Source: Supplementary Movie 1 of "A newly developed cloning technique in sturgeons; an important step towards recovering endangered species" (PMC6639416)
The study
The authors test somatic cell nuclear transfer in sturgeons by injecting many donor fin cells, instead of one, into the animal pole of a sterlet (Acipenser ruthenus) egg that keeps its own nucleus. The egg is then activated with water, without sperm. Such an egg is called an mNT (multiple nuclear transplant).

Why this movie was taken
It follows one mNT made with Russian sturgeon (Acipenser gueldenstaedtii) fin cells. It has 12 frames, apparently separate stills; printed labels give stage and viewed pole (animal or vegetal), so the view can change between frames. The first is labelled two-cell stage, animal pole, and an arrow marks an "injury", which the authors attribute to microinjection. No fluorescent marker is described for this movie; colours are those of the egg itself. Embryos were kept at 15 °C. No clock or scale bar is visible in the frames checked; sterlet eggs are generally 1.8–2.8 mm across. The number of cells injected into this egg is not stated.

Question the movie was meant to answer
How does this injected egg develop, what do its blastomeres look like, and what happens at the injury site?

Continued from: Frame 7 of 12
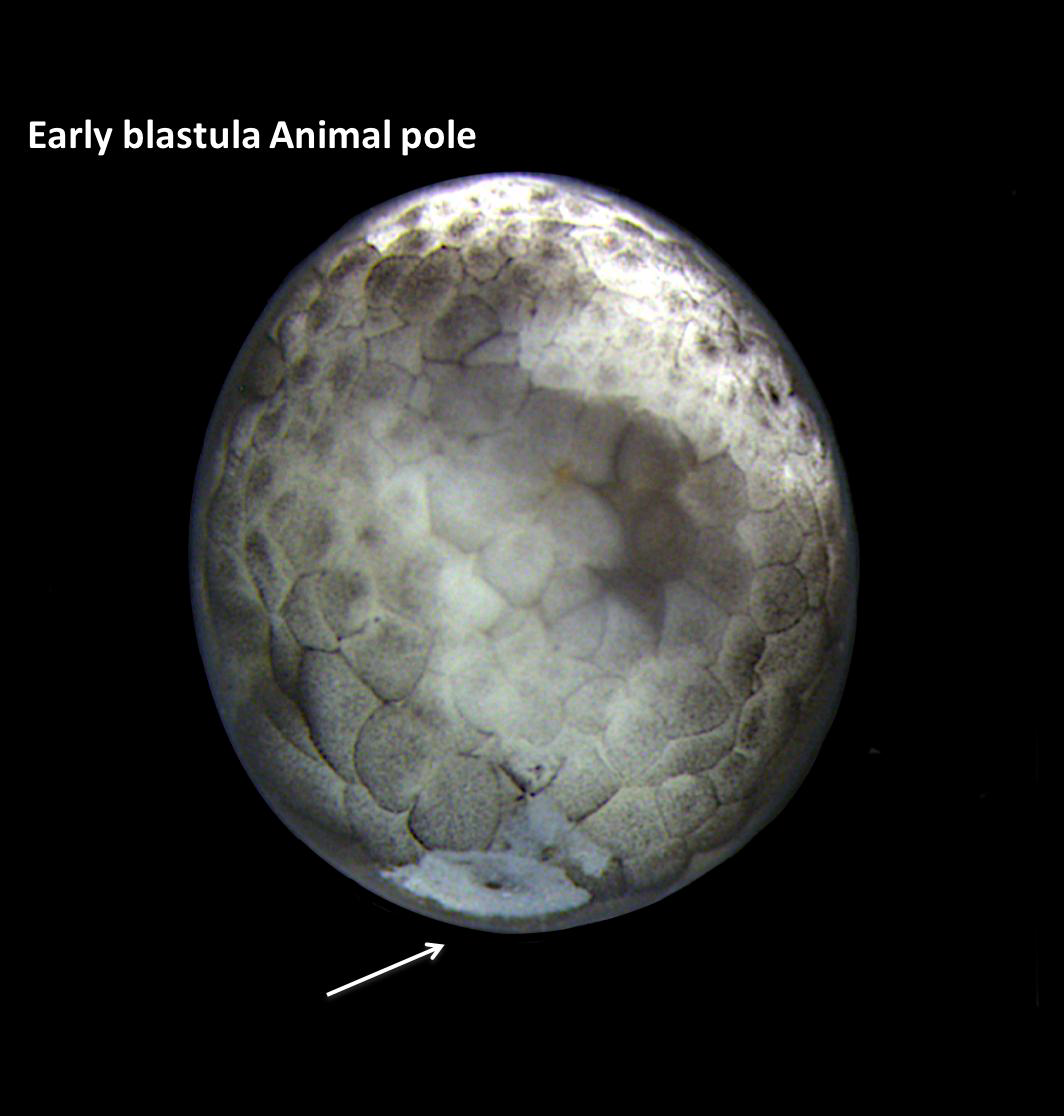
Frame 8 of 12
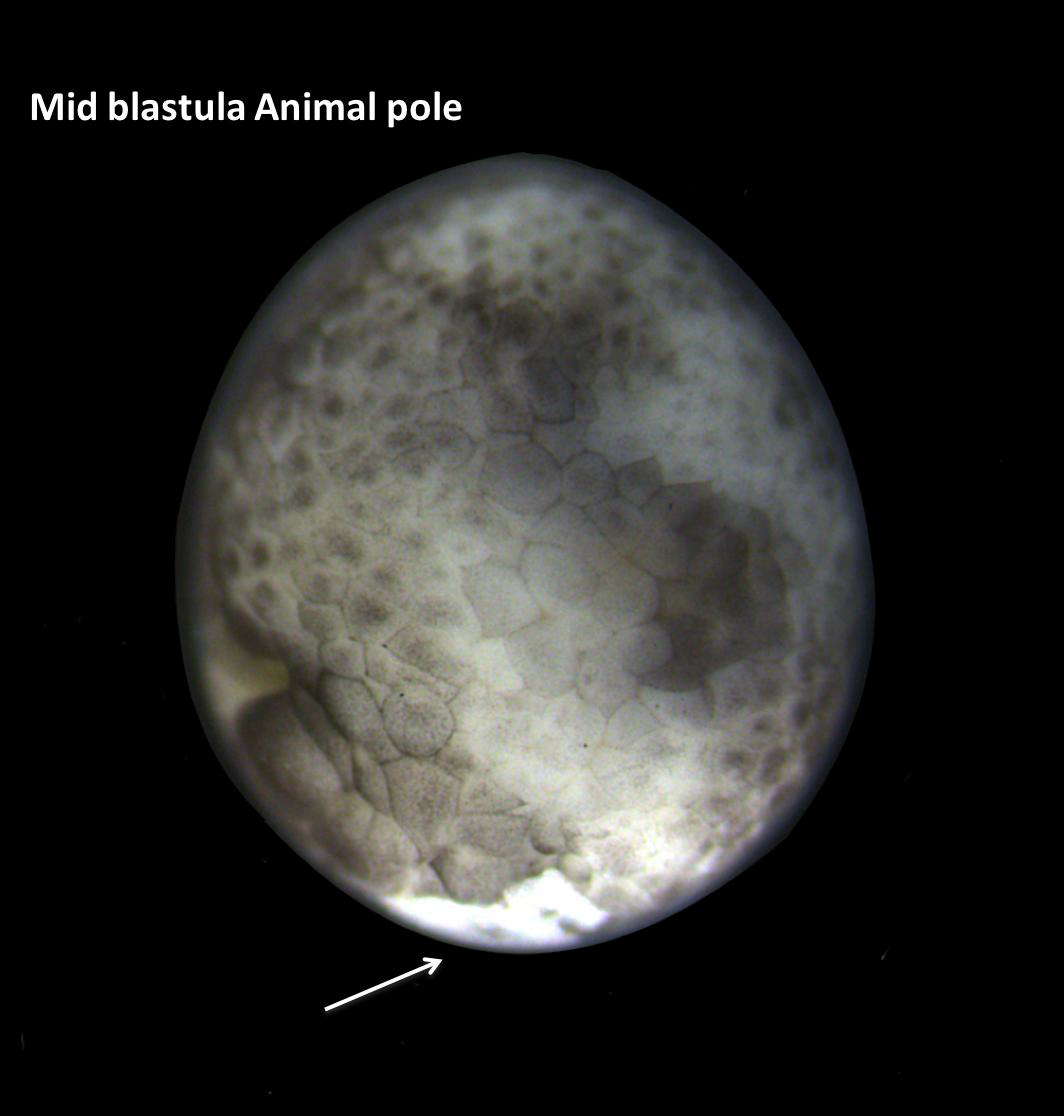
The embryo is still subdividing at mid blastula, but it now looks like a patchwork of fast and slow cell populations. Cells on the far flank, and on the flank clockwise of it toward the wound, have become a much finer mosaic. Even the broad cells that lay on that side of the wound have given way to small ones. Large blastomeres persist at the pole and in a wedge on the wound's other side. Clearly outlined wedge cells cover roughly half the area they did at early blastula, about what one round of division would leave, so they lag but still divide; a few at the outer margin stay much bigger. Several pole cells have hardly shrunk, so their cycles may be longer, and a missing nucleus or faulty spindle cannot be excluded there.

A pale yellowish gap has appeared between the coarse cells and finer tissue at the margin. It could be yolky interior exposed by poor adhesion or incomplete furrowing, or an unpigmented cell. Pale material remains at the wound without a visible cellular cover. Its extra brightness may be lighting, so renewed leakage is not established, but neither is healing.

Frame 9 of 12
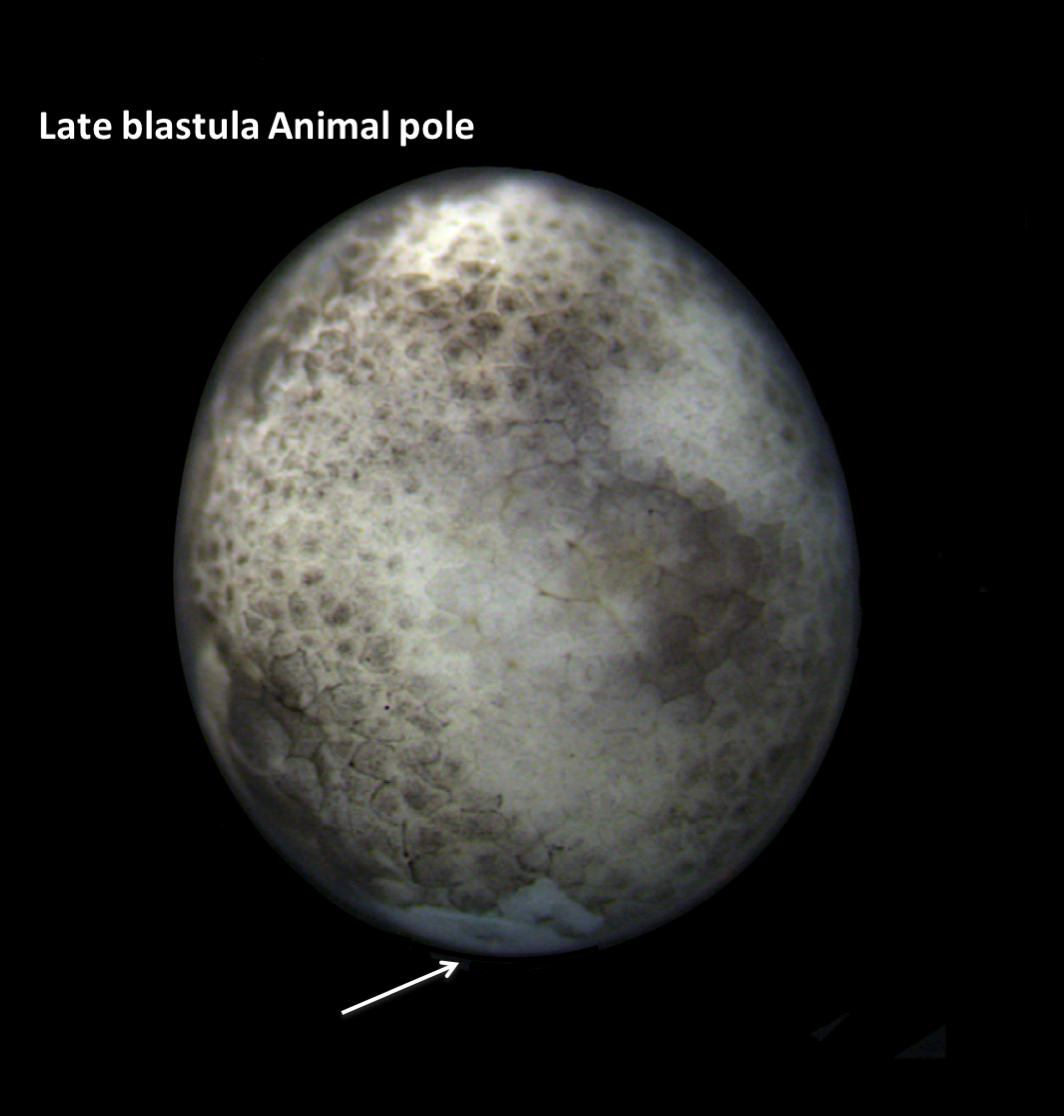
The slow cells have kept cleaving, so the late blastula is more evenly subdivided. In the coarse wedge beside the wound, the large round blastomere and its broad neighbours have given way to many smaller cells. Their slowness was therefore mostly delay and not lost division capacity, though a few large cells remain at the wedge's outer margin.

At the pole, the big rounded outlines have faded into a smoother sheet with faint, smaller contours, probably because cells divided and packed tightly, so the pole cells too seem to have resumed. Thin amber lines persist there, perhaps yolk or pigment in deeper clefts. The dark patch keeps its place while its edge becomes more finely scalloped, as expected if daughters inherit their mother's pigmented cortex with little mixing.

The marginal yellowish gap is less exposed, possibly through crowding. The wound's pale material keeps nearly the same outline but is dimmer, so its earlier brightness was lighting. It looks like a stable, uncellularised plug, neither spreading nor healed.

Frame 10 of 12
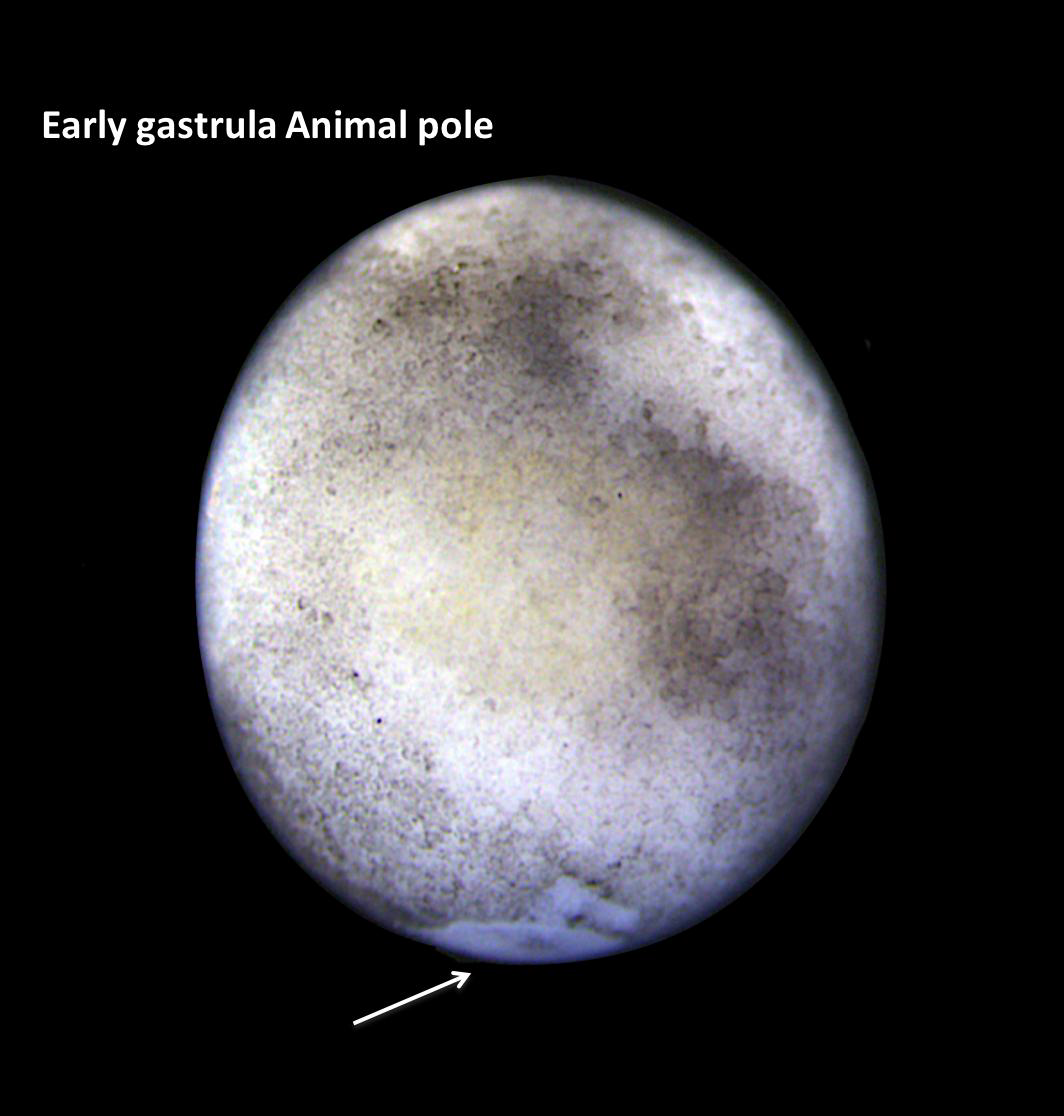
The embryo has kept dividing until its surface cells are fine and fairly uniform, and it is now labelled early gastrula. The coarse wedge beside the wound has become fine speckle, its last large marginal cells no longer recognisable, and the pole is similarly fine-grained. The old size mismatch is largely gone, so even the slowest surface regions kept the ability to divide.

In amphibians and fish, gastrulation needs the embryo's own transcription, so entering it would imply working genomes in many cells, but the retained maternal nucleus could supply these. Inward movement begins nearer the equator, so this view cannot confirm it. The yellowish, smooth area at the pole may be a thinning blastocoel roof, though lighting changed too.

The dark patch keeps its place with a grainier, blurrier edge, suggesting limited mixing of neighbours. The wound plug keeps its notched outline, still uncovered: the surrounding tissue has been remodelled into tiny cells without healing over it.

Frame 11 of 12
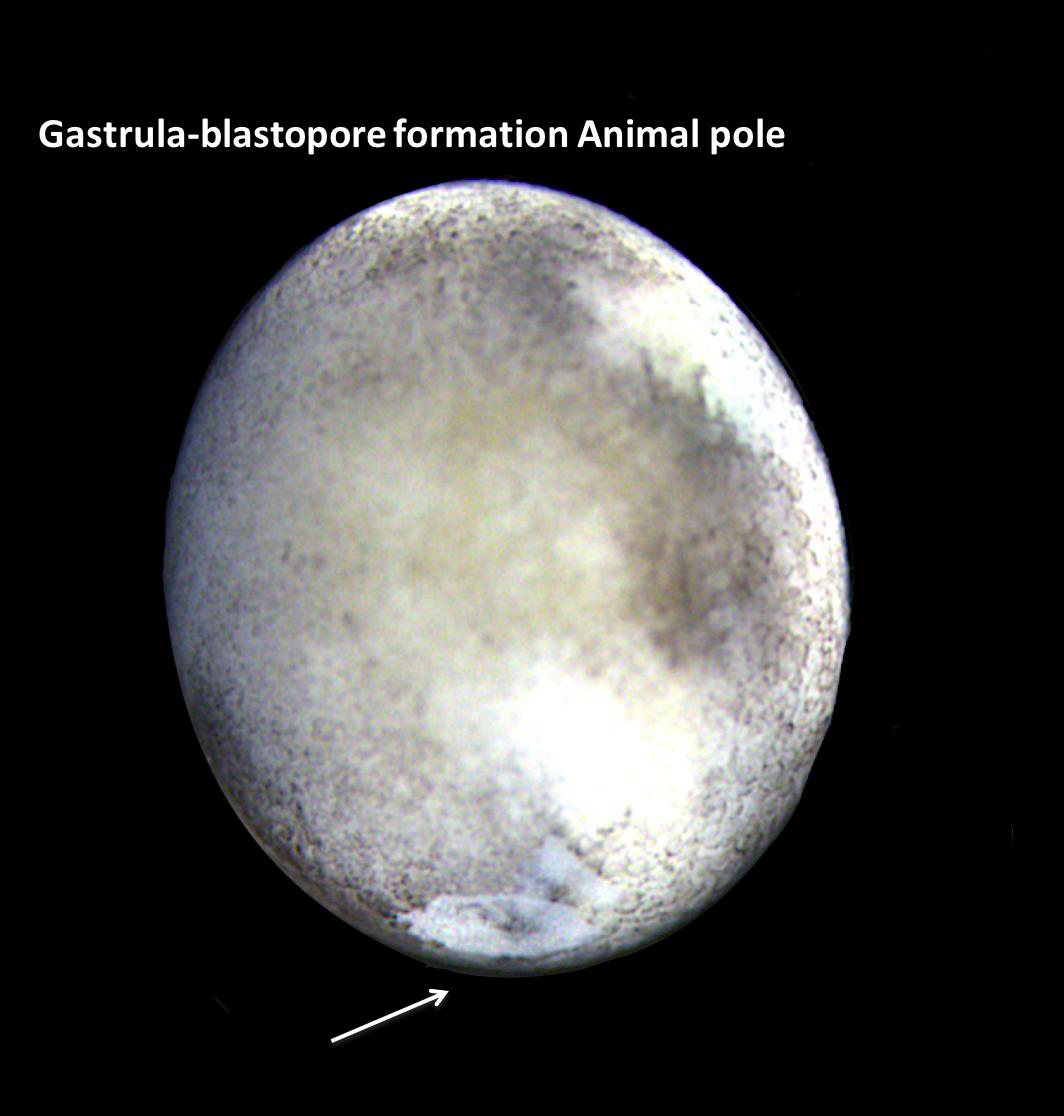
The embryo is now labelled as forming its blastopore, but that happens nearer the equator, so this animal-pole view shows no inward movement. In other sturgeon embryos, the animal cells meanwhile thin and spread toward the vegetal side. The surface here stays a continuous sheet, and the yellowish zone at the pole persists under changed lighting, which fits a thin blastocoel roof; focus has shifted to the margin, so its smoothness adds little.

The marginal cells form a clear cobblestone near the wound and along the adjoining flank, and look coarser than the pole cells did. I probably overstated the surface's uniformity, since yolkier cells should stay larger. The dark patches remain as coherent territories, arguing against wholesale mixing.

The wound plug keeps its notched shape and central crease, still without visible cells on it. More of it shows, with a thin rim beyond, but the far dark patch has shifted toward its own margin, so the embryo has probably tilted rather than the plug enlarging.

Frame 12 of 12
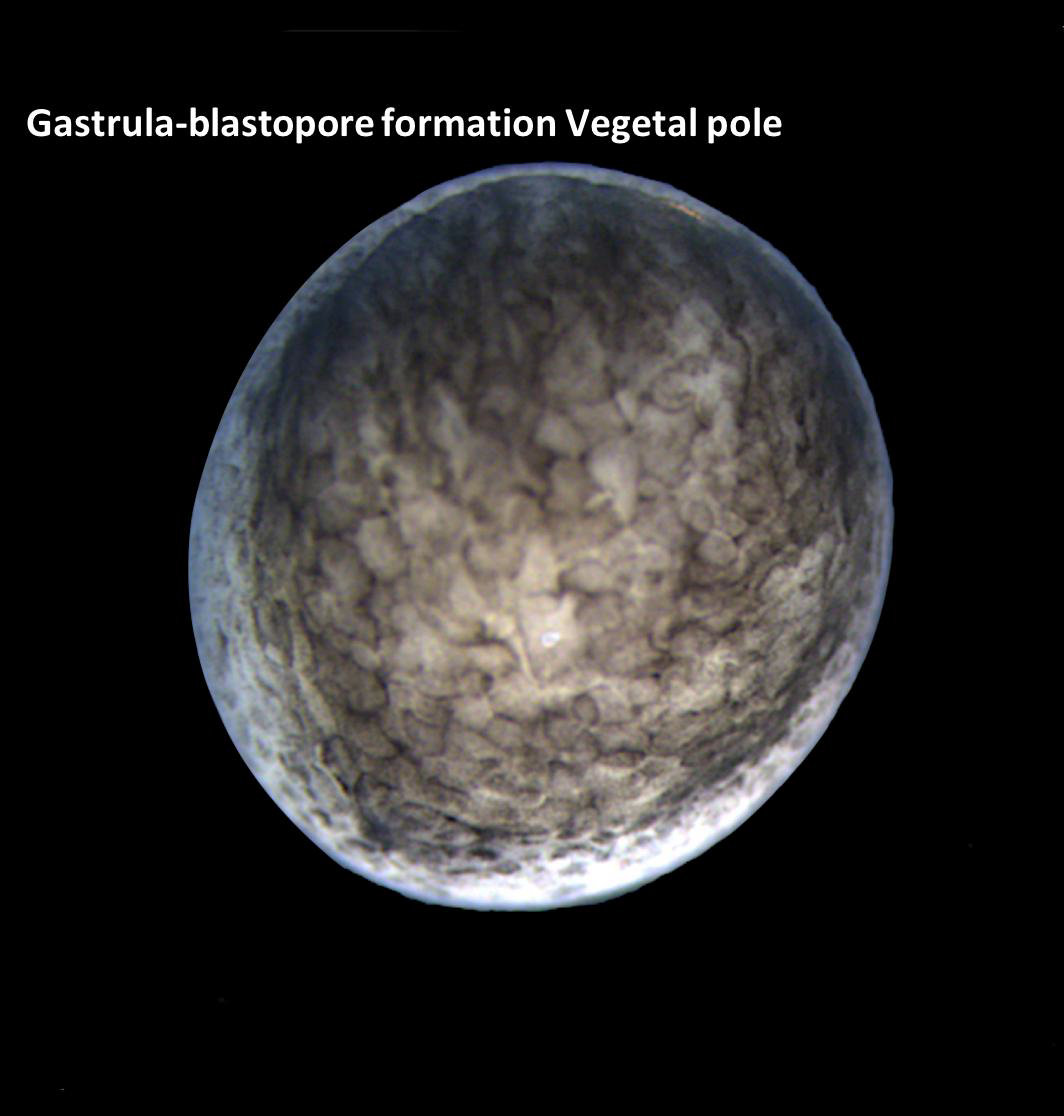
The embryo has divided its yolky vegetal half as well, so cleavage went through the whole egg. This is the same labelled stage turned over, so the contrast with the previous frame is one of region, not time. Vegetal cells are large, rounded to wedge-shaped and uneven, far coarser than the animal sheet. That fits yolk slowing furrows and restores the normal animal-to-vegetal size gradient, though their irregularity may also carry over early misdivisions.

A paler, speckled rim partly encircles this yolky field, sharply edged along one side. It is probably animal or marginal tissue spreading over the yolk cells, and its inner edge may mark the forming blastopore. Cells beside it look elongated along the edge, perhaps through tissue movement, though surface curvature also foreshortens them. A single still cannot show involution.

The wound plug is not recognisable here, so its final fate stays unknown; when last seen it was unhealed. The embryo gastrulates by label despite it, but nothing visible identifies whose genome drives this.

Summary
After water activation without sperm, the injected egg cleaved and divided its stored yolky cytoplasm, while its outline grew only about 15% in area, with no scale bar to exclude changed magnification or flattening. In an earlier study, sterlet eggs injected with medium alone did not develop (0 of 50; PMC5902484), so activation alone probably does not explain the cleavage. The frames carry no clock, so only stage labels give timing. From the two-cell to the eight-cell stage (frames 1–3), furrows cut unequal blastomeres, mostly away from the wound. By the 32-cell stage (frame 4), one giant blastomere lay beside the injury while the far flank held small cells; it then divided into two nearly equal cells (frame 5). Cleavage became a patchwork, with fine mosaics on the flanks and coarse cells at the pole and beside the wound through mid blastula (frames 5–8). The slow regions had largely caught up by late blastula and early gastrula (frames 9–10). In the labelled blastopore stage (frames 11–12), the vegetal half is divided into coarse cells, partly encircled by finer, probably marginal or animal tissue. In other fish and amphibians, maternal products drive most early cycles, so reaching these stages doesn't reveal donor-genome activity; the one larva raised in that earlier study carried only sterlet DNA (PMC5902484).

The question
The movie answers partly. The injected egg reaches the labelled gastrula through whole-egg but unequal, asynchronous cleavage (frames 1–12). Its blastomeres vary greatly in size and pigmentation, most clearly in frames 4–8; animal surface cells become finer and more even in frames 9–10, and vegetal cells stay large in frame 12. The injury never visibly heals. Its pale disc spans about 0.3 of the embryo's width in both the two-cell and the blastopore stage, and its apparent changes, such as the small bump in frame 3, are mostly viewing angle. A ragged arm beside it is seen from frame 4 onward. No cells are visible on the plug through frame 11, while nearby tissue keeps dividing, and it isn't recognisable in the vegetal view. Separate stills of one embryo can't show cell movements, establish that microinjection caused the irregular cleavage, reveal which nuclei contribute, or show later survival.

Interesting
Large cells beside the wound keep halving from the 32-cell stage to mid blastula and catch up by early gastrula (frames 4–10). Small cells may slow first as their DNA and nuclei rise relative to cytoplasm, a ratio that affects cycle lengthening in Xenopus (PMC5554259), or furrows may finally partition cytoplasm holding several nuclei. The catch-up is fairly certain, its cause is not. Time-lapse imaging of labelled histone and membrane would separate these.

Cells near the pole stay larger than many flank cells (frames 6–8), reversing the usual gradient. Injected cells or extra centrosomes may disturb spindles there; single-cell transplants in the earlier study that reached blastula were described as cleaving normally (PMC5902484). I'm moderately sure of the pattern, unsure of the cause. Tubulin and DNA staining, compared with single-cell transplants and with fertilised eggs given a sham injection, would test it.

A dark patch keeps its place from frame 7 to frame 11, near the dark blastomere of frame 4. It may be a coherent clone inheriting pigmented cortex, with little mixing. Confidence is moderate because stills break lineage and lighting changes. Injecting that blastomere with a lineage dye would test it.

